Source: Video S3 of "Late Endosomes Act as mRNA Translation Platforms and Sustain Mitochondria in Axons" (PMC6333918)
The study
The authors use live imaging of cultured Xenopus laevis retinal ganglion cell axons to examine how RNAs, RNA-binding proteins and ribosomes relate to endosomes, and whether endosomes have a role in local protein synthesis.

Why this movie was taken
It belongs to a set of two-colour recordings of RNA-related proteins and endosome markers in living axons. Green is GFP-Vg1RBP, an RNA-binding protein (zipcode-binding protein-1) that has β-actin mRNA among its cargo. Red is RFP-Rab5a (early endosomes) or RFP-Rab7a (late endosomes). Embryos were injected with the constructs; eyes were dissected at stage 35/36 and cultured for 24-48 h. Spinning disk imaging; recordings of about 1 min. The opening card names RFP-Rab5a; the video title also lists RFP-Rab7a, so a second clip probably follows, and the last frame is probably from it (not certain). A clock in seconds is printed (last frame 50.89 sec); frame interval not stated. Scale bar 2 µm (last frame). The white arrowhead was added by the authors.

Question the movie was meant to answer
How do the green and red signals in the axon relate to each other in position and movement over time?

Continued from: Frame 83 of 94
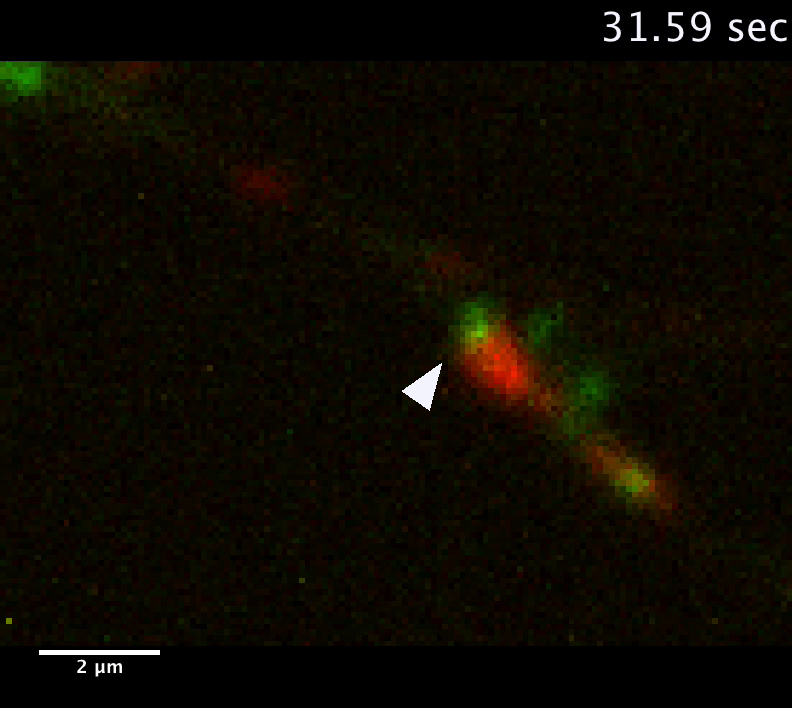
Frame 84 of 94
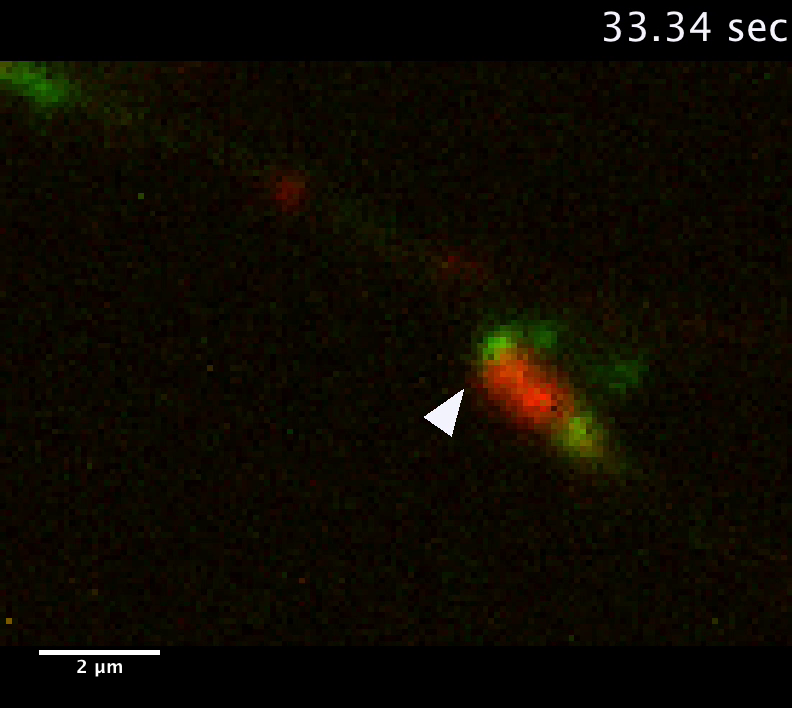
The two Vg1RBP-endosome pairs have met head-on near the fork. The elongated endosome's Vg1RBP covers about 1.2 µm in 1.75 s, roughly 0.7 µm/s, toward the marked pair, while the marked granule and its late endosome advance about 0.4-0.5 µm the other way. Opposite motors on a shared track could bring them together. The endosomal signals, including the stationary body between them, now form one continuous structure with Vg1RBP at each end. Late endosomes can fuse or touch briefly and part, but one frame of contact cannot tell these apart, and an earlier contact here came undone.

Vg1RBP stays with the moving endosome through this run, so my doubt about attachment in the second pair weakens, though a faint tail trails behind it.

The farther free granule shifts about 0.6 µm, mostly sideways into the angle between the shaft and the second process, possibly displaced by the crowding; the nearer one hardly moves. Behind the marked pair, the small endosome creeps another 0.5 µm toward it, supporting its reversal.

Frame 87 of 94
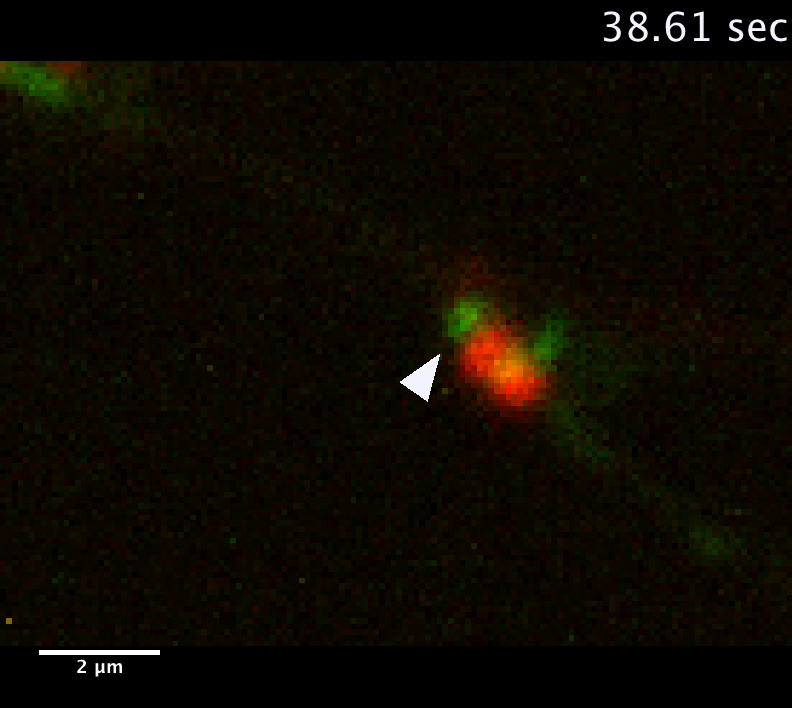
After meeting, the two Vg1RBP-endosome pairs stay together and back up as one assembly. The marked granule and its late endosome slip about 0.7 µm in 5.3 s, fastest at the end, while the nearer free granule hardly moves, so this is not axon drift. They now go the way the elongated endosome was travelling, as if its motors had won, though recoil could contribute. The marked granule, now leading, keeps to its end through yet another reversal, which strengthens docking.

The second Vg1RBP moves about 1.5 µm inward and now overlaps the endosomal signal, which has shortened. That could reflect fusion, but two lobes remain faintly visible, so bodies lying tightly side by side are at least as likely.

The small endosome beyond the marked granule reverses again and, if it is the same one, runs about 4 µm away at up to 1.4 µm/s, reaching another Vg1RBP granule without visibly carrying it off. Association therefore remains selective. Faint Vg1RBP also appears farther along the shaft.

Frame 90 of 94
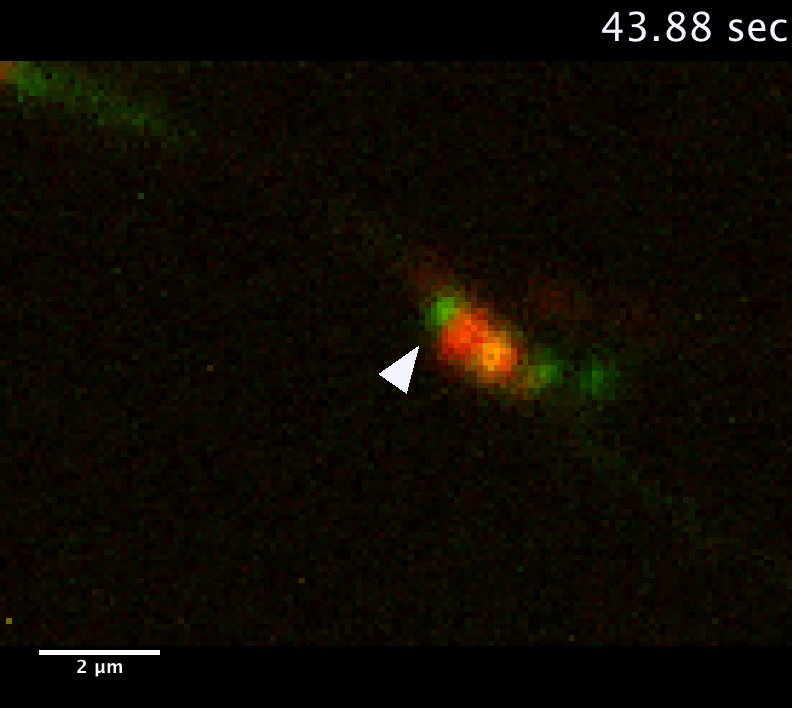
The assembled endosomes and their Vg1RBP keep together while their backward slide slows to a creep. The marked granule moves only about 0.4 µm in 5.3 s, under 0.1 µm/s, always at the same end of the late endosome. The two endosomal lobes draw slightly closer, from about 0.8 to 0.7 µm, and the overlapping Vg1RBP sits on the rear lobe. Persisting lobes favour bodies pressed together over complete fusion, while balanced motors or crowding could explain the slowing.

Beside the rear end, the Vg1RBP resolves into two spots, which lie nearly in line behind the assembly by 43.88 s, the nearer touching a small endosomal tail. Both appear to shift about 0.6-0.7 µm sideways in the last step, within the angle of the fork, so a flexing of the fork is as likely as transport, and docking cannot be claimed.

The assembly has backed up against a faint endosomal signal, probably the resident body at this spot since the start, which now shifts with it, perhaps pushed. A small Rab7a signal also appears on the second process by 43.88 s, without clear Vg1RBP. Farther ahead, Vg1RBP spreads into a streak toward the assembly, perhaps granules leaving a cluster.

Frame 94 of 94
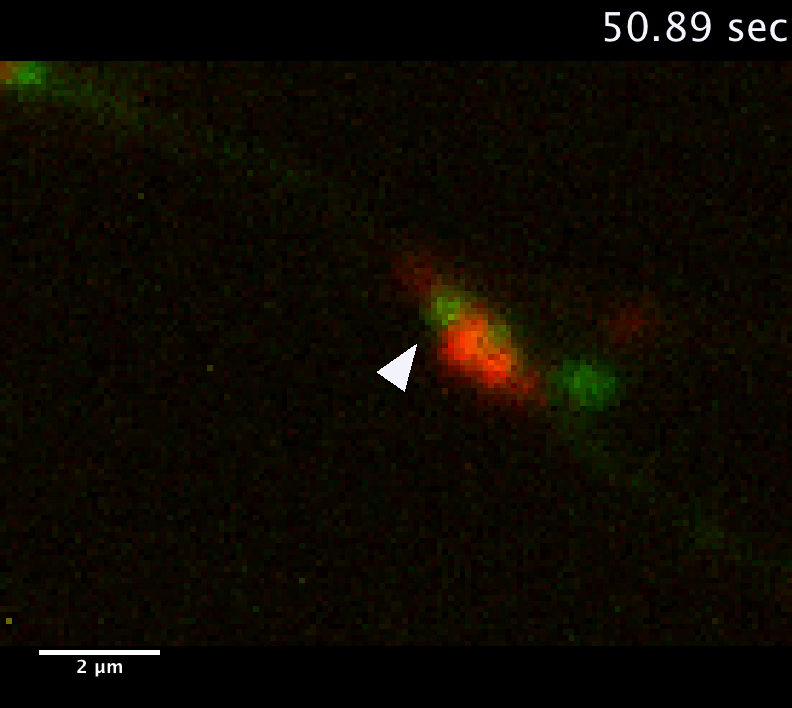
The coupled pair has stalled: the marked Vg1RBP granule and its late endosome shift no more than about 0.2 µm in 7 s, with no net travel, still in contact. That makes 40 s together since the catch-up, through runs, reversals and now a pause, which is strong evidence for a physical link, though its molecules remain unseen. The faint endosomal signal ahead stays against the granule, so crowding could help hold it now.

The second Vg1RBP fades by nearly half over the rear lobe between 47.38 and 50.89 s and now flanks the endosome, perhaps after shifting over its surface. The marked granule changes much less, so bleaching is unlikely, although focus could contribute.

Behind the assembly, the two free Vg1RBP spots join into one by 47.38 s, which touches the endosomal tail near 49 s and then separates slightly, so contact again does not ensure docking. Meanwhile the small Rab7a body on the second process moves about 1 µm away from the assembly by 49.13 s, then pauses, without visible Vg1RBP. Ahead, the Vg1RBP streak condenses, then seems to retreat about 1 µm in 1.75 s, probably by motor, showing that other cargo still moves while the docked pair pauses.

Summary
Axons move Vg1RBP granules, which in other work carry mRNAs such as β-actin, along the same narrow shaft as endosomes. In the Rab5a clip, one granule stays against a nearly stationary endosome from 0 to 48 s. A second arrives at 10.2 s, near 1.5 µm/s in its last burst, stays about 23 s, then carries on in the same direction, ending about 3 µm beyond the pair.

In the Rab7a clip, a marked granule starts about 1.8 µm from the large late endosome and catches it at 10.53 s, moving near 1 µm/s. The two then stay in contact for about 40 s. They reverse repeatedly, run 1.3 µm together by 31.59 s, meet another Vg1RBP-endosome pair by about 33 s near a fork with a second process, slide back with it and stall by 50.89 s. Small endosomes come and go along both processes, and at least one appears to pass the docked granule without dislodging it. Opposing microtubule motors probably drive these movements, and a flexible tether could join granule to endosome, but neither motors nor tethers are visible.

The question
The movie answers this partly. Some Vg1RBP granules lie beside endosomes, usually at one edge, and can move with them; others remain free or leave. The strongest evidence is the joint motion in the second clip (frames 72-94), especially the reversals at frames 78-81 and the long step at frame 83. The Rab5a clip (frames 16-49) shows lasting contact and a long pause by a passing granule, but the lasting pair hardly moves, so coupling there is less certain. Two short stretches of axon cannot show how common association is, and the resolution cannot prove direct binding. The movie does not show mRNA or translation.

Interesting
1. The marked granule keeps to one end of the late endosome through reversals, leading or trailing, whereas the Rab5a pair's order flips at about 45 s. Late endosomes might have a fixed docking patch. Confidence is moderate for the end-keeping and low for a stage difference. Simultaneous two-channel super-resolution imaging of many pairs, with depletion of annexin A11, a known granule-lysosome tether (PMC6890474), would test this.

2. The marked granule reaches its endosome faster than the endosome moves, then slows to its pace. Granules may use their own motors before becoming passengers. Confidence is moderate; blockage could contribute to the slowing, although small endosomes seem to get through. Tracking motors on granules, or acutely detaching endosomal motors, would show which one drives each phase.

3. Two endosome-granule pairs meet head-on near the fork, where free granules also linger, then compact and back up together while one Vg1RBP signal shifts inward and later weakens. In Xenopus retinal axons in vivo, RNA granules dock where branches emerge (PMC5563073), so the fork could be a site where endosomes gather or exchange granules. Confidence is high for the meeting, moderate that the fork is a true branch, and low for exchange or fusion. A membrane marker, photoconvertible Vg1RBP, a luminal content-mixing assay and correlative electron microscopy would separate these possibilities.

